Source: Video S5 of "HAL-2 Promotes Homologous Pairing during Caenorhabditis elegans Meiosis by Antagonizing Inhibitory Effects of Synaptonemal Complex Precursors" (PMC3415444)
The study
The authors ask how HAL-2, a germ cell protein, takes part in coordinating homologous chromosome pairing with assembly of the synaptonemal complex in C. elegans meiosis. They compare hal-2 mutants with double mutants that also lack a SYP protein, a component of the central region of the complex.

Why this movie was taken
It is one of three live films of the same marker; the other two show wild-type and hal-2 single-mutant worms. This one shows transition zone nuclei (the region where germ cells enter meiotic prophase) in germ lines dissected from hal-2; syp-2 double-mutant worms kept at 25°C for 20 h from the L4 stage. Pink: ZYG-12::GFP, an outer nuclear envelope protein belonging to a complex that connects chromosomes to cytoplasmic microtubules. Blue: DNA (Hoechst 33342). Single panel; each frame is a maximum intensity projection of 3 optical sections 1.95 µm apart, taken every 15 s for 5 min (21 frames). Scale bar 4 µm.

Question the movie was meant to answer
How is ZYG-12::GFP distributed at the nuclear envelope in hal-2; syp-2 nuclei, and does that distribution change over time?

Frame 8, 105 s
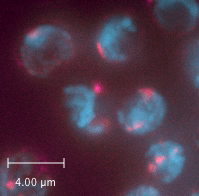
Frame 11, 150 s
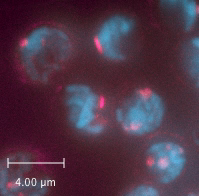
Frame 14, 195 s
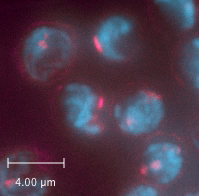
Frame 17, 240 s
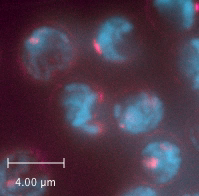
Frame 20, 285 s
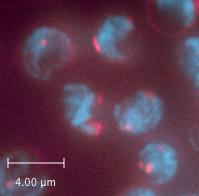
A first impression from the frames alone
The ring of chromatin appears to open into a C, with the gap far from the patch. Seen: at 0-60 s the chromatin forms a nearly closed ring around the dark center. A notch is visible at 105-120 s, and by 285-300 s the chromatin looks like a thicker C, open on the side roughly opposite the patch. Inference: this could be an early step of chromosome clustering toward the ZYG-12 side, caught live. A slow roll of the nucleus or focus drift could also open the ring in projection. The notes mention spread chromatin but not this directional change.

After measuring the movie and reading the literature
Chromatin ring reshapes but does not cluster further
In one germ-cell nucleus of a worm mutant, a faint gap in the DNA ring lies opposite a moving patch on the nuclear envelope, but the gap is there from the start and the DNA becomes no more one-sided in five minutes, so the clip does not show chromosome clustering beginning.

What cannot be tested comes first: no raw sections or depth information exist, so what caused the shape change is inferred. Everything about the target rests on one nucleus.

As worm germ cells enter meiosis, chromosomes are tethered to ZYG-12 patches on the nuclear envelope and gather to one side, turning ring-like DNA into a crescent. The first reader thought one nucleus, with mostly diffuse ZYG-12 and spread DNA, was caught starting this.

Part of the description is right. A DNA-poor sector lies inside the rim almost opposite the patch, and a notch sharpens at about 105-150 s. The directional change is not there. The sector is already weakest in the first frame, its DNA does not fall (it rises slightly, p 0.06), and ring closure shows no significant trend. The closure measure does register a ring-to-C-to-ring change in one wild-type nucleus. Clustering should raise the DNA share near the patch; it falls, 0.41 to 0.35, with every center and background tried and after bleed-through subtraction. Against this reading, the fall in total asymmetry depends on the haze correction, and a concentration index rises slightly, mostly in frames with poor centering.

The best explanation is ordinary. Dense DNA and patch positions co-vary (rho about 0.9), a relation that survives bleed-through subtraction and weakens with patch pixels masked (0.82 and 0.54). Between 150 and 165 s the patch jumps about 1.4 um onto the nuclear face and asymmetry drops in the same interval. The cap moves 4-6 px in two steps there while the other two regions move 1-3 px. That suggests local, patch-linked motion, but a similar cap step occurs earlier, the notch sharpens before the jump, and a tilt in depth cannot be excluded in a projection of three sections 1.95 um apart.

Controls limit any direction claim. Four of four patch-free hal-2 nuclei drift in asymmetry by as much, two up and two down, and none of the four opens a ring in any of 21 frames. So asymmetry can drift without patches. Few foci and spread DNA would fit a nucleus leaving the clustered state (Figure S7) as well as one entering it.

The paper uses the movie only to show that restored patches move; its fixed images show rings and C shapes side by side. Spherical-to-crescent reorganization is described in PMC5920155, and patch-led movement is reviewed in PMC6823321. One likely relevant live study could not be opened. The observation is partly confirmed, clustering is not supported, and the remainder fits known chromosome movement.

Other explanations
1. Early clustering caught live (about 4%). For: gap opposite patch; slight rise in concentration index. Against: patch-side share falls, gap present at 0 s, gap sector does not empty.
2. Whole-nucleus tilt (about 20%, counted inside the 80%). For: patch goes from rim to face. Against: cap and patch move while right arc and lower arm barely do. A rotation in depth moves surface features unequally in projection, so this is not excluded.
3. Haze, rising Hoechst or focus drift alone (about 10%). For: background doubles; total offset depends on background method. Against: the notch outline is sharp, and fine-structure index is steady at 1.41-1.52 to frame 18.
4. Start of redispersal or exit from the transition zone (about 6%). For: few foci, dispersed DNA, falling patch-side share; post-transition nuclei of this genotype keep one focus (Figure S7). Against: a second focus from frame 5; patch-free hal-2 nuclei drift equally.

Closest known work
Nearest opened: PMC5920155 (opened, passages; Link et al. 2018): meiotic-entry nuclei that are phospho-SUN-1 positive and spherical, later crescent; the transition the first reader had in mind, staged with phospho-SUN-1 and SC markers in stained germlines, not followed in one live nucleus in the passages read.
PMC3415444 (opened, source): moving, chromosome-associated patches and fixed C/ring nuclei in this genotype; no time course of DNA shape.
PMC6823321 (opened, passages): review of envelope-led chromosome movement; nuclear rotations and chromatin oscillations in rodents.
PMC3649994 (opened, passages): variable clustering and movement-driven pairing in spd-3.
PMC3255982: tried, not in the open collection, untested. PMC6527391, PMC9908027: search results only.
Left as new: only the time-resolved description of this one nucleus, which is within the drift of controls.

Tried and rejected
DNA-threshold segmentation was contaminated by neighbor haze (hull 2900-4200 px) and discarded. Rim-fitted centers wander several pixels, so fixed centers and three backgrounds were used. Gap widening in frames 20-21 came from center jumps. Ring closure on the crescent nucleus gave unstable values from near-zero normalization or a wrong disk, so it was not used. A first bleed-through script failed; the repeat ran. The earlier statement that the cap's 11-12 shift stood alone was narrowed: steps 2-3 and 10-11 are as large or larger.

